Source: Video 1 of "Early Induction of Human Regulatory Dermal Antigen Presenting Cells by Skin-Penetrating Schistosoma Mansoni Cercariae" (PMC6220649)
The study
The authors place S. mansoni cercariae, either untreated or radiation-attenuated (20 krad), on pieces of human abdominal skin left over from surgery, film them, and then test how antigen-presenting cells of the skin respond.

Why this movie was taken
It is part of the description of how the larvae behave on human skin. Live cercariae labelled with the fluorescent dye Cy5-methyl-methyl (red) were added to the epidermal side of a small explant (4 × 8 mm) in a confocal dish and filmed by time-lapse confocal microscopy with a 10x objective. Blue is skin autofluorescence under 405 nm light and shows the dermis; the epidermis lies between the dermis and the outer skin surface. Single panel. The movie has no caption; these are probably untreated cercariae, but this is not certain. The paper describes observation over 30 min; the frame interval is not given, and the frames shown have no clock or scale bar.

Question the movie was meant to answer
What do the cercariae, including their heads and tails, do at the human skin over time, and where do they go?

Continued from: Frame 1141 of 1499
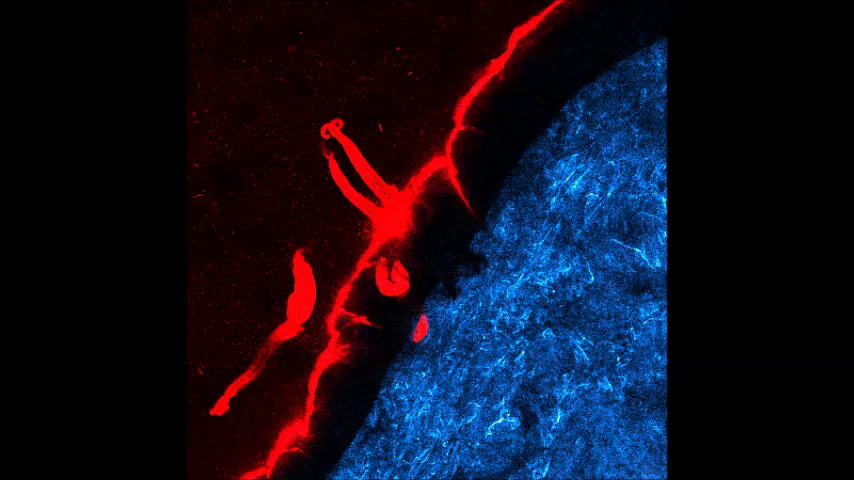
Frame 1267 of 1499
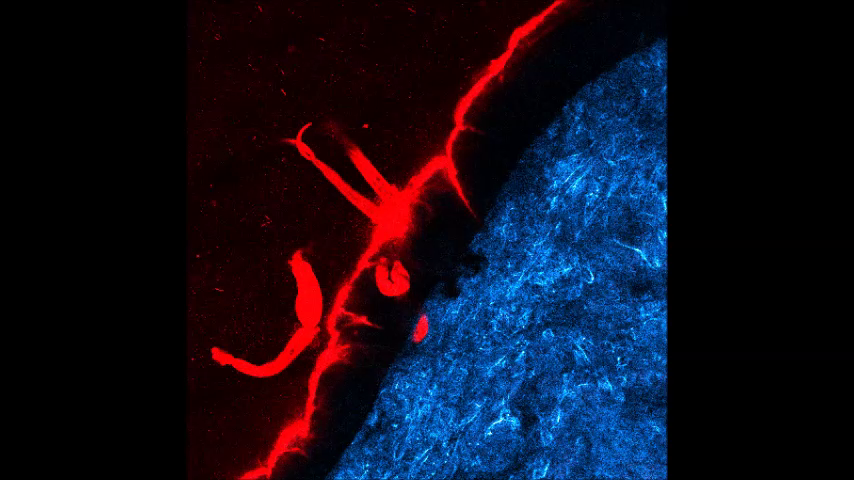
The free cercaria is still flexing around a fixed front end, not penetrating. Its tail first curls gradually, the end swinging outward while the body hardly moves. Late in the interval the whole stem returns to focus as a smooth arc, and the rear of the body swings toward the skin. The rear is now nearest the surface while the narrowed tip stays put, which strengthens the case that the oral sucker grips something other than skin, and this is not an entry posture.

The more mobile anchored tail repeatedly loses and regains its outer end, then straightens with its fork spread open. Its neighbour, long straight with a curled tip, finally changes: its end fades, probably tilting out of focus. The late changes outside fall close together, so moving medium could contribute. A focus shift is unlikely, because the paired larvae and first schistosomulum keep their outlines, apart from the cleft across the leader darkening a little further; none gains depth.

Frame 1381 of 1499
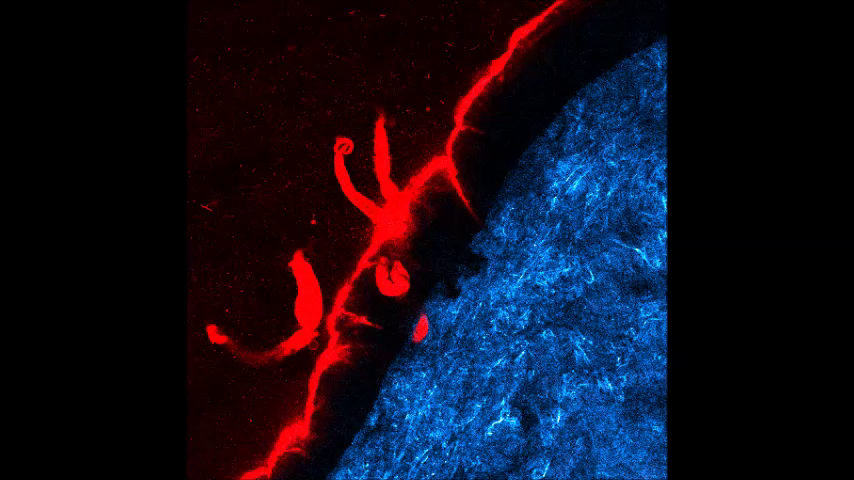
The quieter of the two anchored tails has become active, so both still have working muscle. Both first lose their outer ends, which tilting or moving medium could cause, but then they diverge. The formerly straight tail shrinks to a stump, turns more upright, and re-extends from the same base in a new direction, away from its neighbour. The neighbour bows into an arc with its tip coiled into a ring. Separate movements like these fit independent contractions better than flow, and they weaken my suggestion that moving medium changed both tails. They still drive nothing inward.

The free cercaria's body and narrowed front end stay put while its tail curls inward, the mid-stem arches out of focus, and the end swings partly back outward. A faint, round outline persists beside the body-tail junction, perhaps a surface bleb or secreted droplet, though debris is possible.

The paired larvae stay in the epidermis just short of the dermis, and the first schistosomulum keeps its place in the outermost dermis, with no further entry.

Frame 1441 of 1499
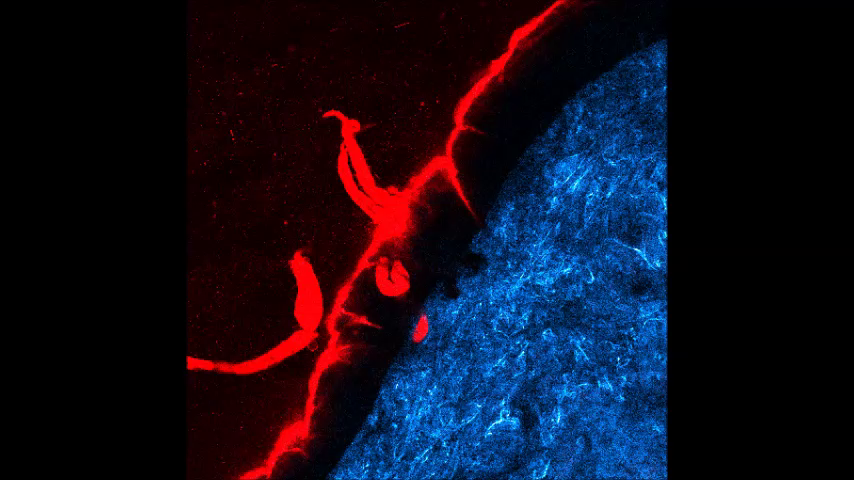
The two anchored tails have swung back together and then largely settled, still working as muscle but not driving anything inward. The tail that had turned away leans quickly toward its neighbour and comes into view with its fork, one branch hooked and the other curled, then mostly holds that pose. The neighbour briefly opens its coiled tip toward the other stem, recoils, and ends with its tip against it. The divergence I noted last time was therefore temporary. The fork branches moving separately from the stem favours local contraction, although the final contact could be passive or a slight entanglement.

The free cercaria's tail straightens gradually. Its faded middle returns to focus and its end reaches out of view, confirming again that stem and body are joined. The body and narrowed front end stay put, and the rounded outline at the junction persists, so a fixed bleb or stuck debris is likelier than a freely drifting particle.

The paired larvae in the epidermis and the first schistosomulum in the outermost dermis gain no depth.

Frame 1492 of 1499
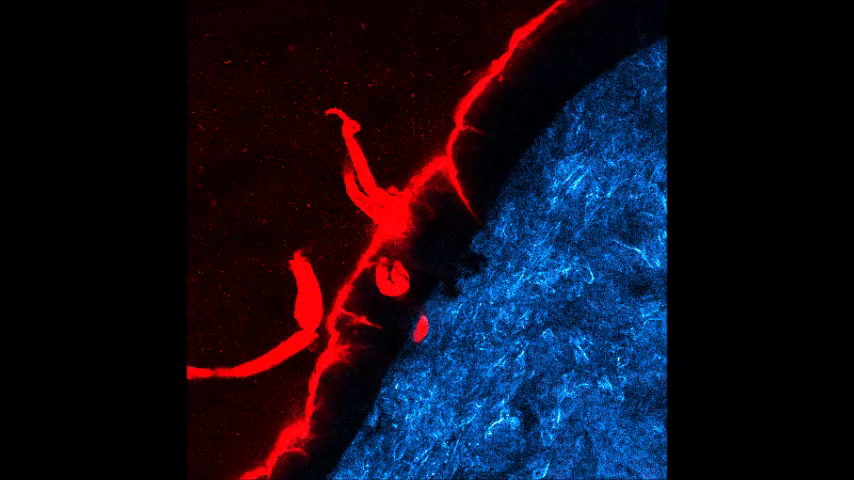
The invasion ends halted, with muscle still visibly working only outside the skin. Of the two anchored tails, one holds its straight stem and hooked, curled fork almost still. The more mobile neighbour bends across it: a thin process, probably one of its fork branches, shows on the far side, fades, reappears nearer the base, then vanishes as the tail's outer end leaves focus. The tip I described as resting against the other stem has therefore probably crossed it, and this sliding fits slow contraction, though slack settling is possible.

The free cercaria's tail swings slightly and straightens while its body and narrowed front end stay put, still attached and untransformed.

The paired larvae end in the epidermis about a body width short of the dermis, and the first schistosomulum just inside the outermost dermis. Tail loss is clear for the first larva and probable for the pair. The spread is plausible: in sections of human skin at 30 and 120 minutes, about 90% of invaded larvae were in the epidermis and the rest in the superficial dermis (PMC2467291). The halt may be rest during transformation, tissue resistance or lost viability.

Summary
Cercariae grip skin, push their bodies through it and shed the tail. From other work, gland proteases loosen the tissue. No clock is shown, so times are frame numbers; the 1499 frames hold only 200 distinct scans, each repeated about 7.5 times. If they span the 30 min of observation, which is a guess, a scan takes about 9 s.

At frame 1, one larva was already crossing the outer surface while its tail beat. By frame 46 it was inside without its tail, its tip at the dermal edge, having advanced at a fairly even pace. By frame 76 it had turned along that edge, by about frame 130 most of its visible body lay in the outermost dermis, and it made almost no progress after frame 160.

At a shared site, entry was about four times slower. The leader deepened until about frame 226, then stopped about a body width short of the dermis. A second larva followed until about frame 310. Their deep ends met at about frame 355, forming a U, and both stayed in the epidermis. Two tails remained anchored outside, moving until the end.

A free cercaria tested the skin from about frame 265 but never entered, and kept its tail. From about frame 691 its front end was fixed in place off the skin.

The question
The movie answers much of this. Heads squeeze through the outer surface and enter the epidermis; two stop there and one lies just inside the dermis, within about a body width of the border. Overlap through the optical section could exaggerate its depth. Tails beat during entry and stay outside; one was clearly shed (frames 1 to 46), and the anchored pair probably were too. The first head's turn and arrest show in frames 76 to 205, and shared-site entry in frames 76 to 331. The later frames (550, 1051, 1492) show no deeper movement. This matches human skin sections at 30 and 120 min, where about 90% of invaded larvae were in the epidermis and the rest in the superficial dermis (PMC2467291). One optical plane, few larvae, uncertain treatment and unknown frame interval limit any general claim about final destination.

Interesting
1. The first larva crossed the epidermis quickly, then turned and stopped just inside the dermis, while its outline shrank to under half by about frame 300. It may be contracting, sinking out of the plane, resting or dead. A pause near the base of the epidermis is normal, since larvae transform there (PMC9062357). The arrest in this plane is clear, the cause uncertain. Viability dyes, longer z-stacks, collagen IV or laminin staining and protease inhibitors could test this.

2. Anchored tails kept bending long after inward progress stopped (frames 331 to 1492). Tail activity is probably uncoupled from invasion: in the study's other movie, two tails stay lodged in the skin and go on moving after their bodies have left. Two tails for two bodies fits this here, but the separation itself was hidden in the labelled mass. Labelling heads and tails differently, with z-stacks and glycogen measurements, would help.

3. Thin Cy5 streaks reach from the surface into the epidermis away from the larval bodies. The longest deepens from about frame 130 to 1051, crossing roughly three-quarters of the epidermis, and a Cy5 haze appears outside the skin near its base at about frame 316. Dye or shed larval material may spread along folds or clefts, perhaps exposing skin cells beyond the entry tunnels. The lengthening is real; its content is a guess. Dye-only and heat-killed controls, plus antibodies to larval secretions, would distinguish these.

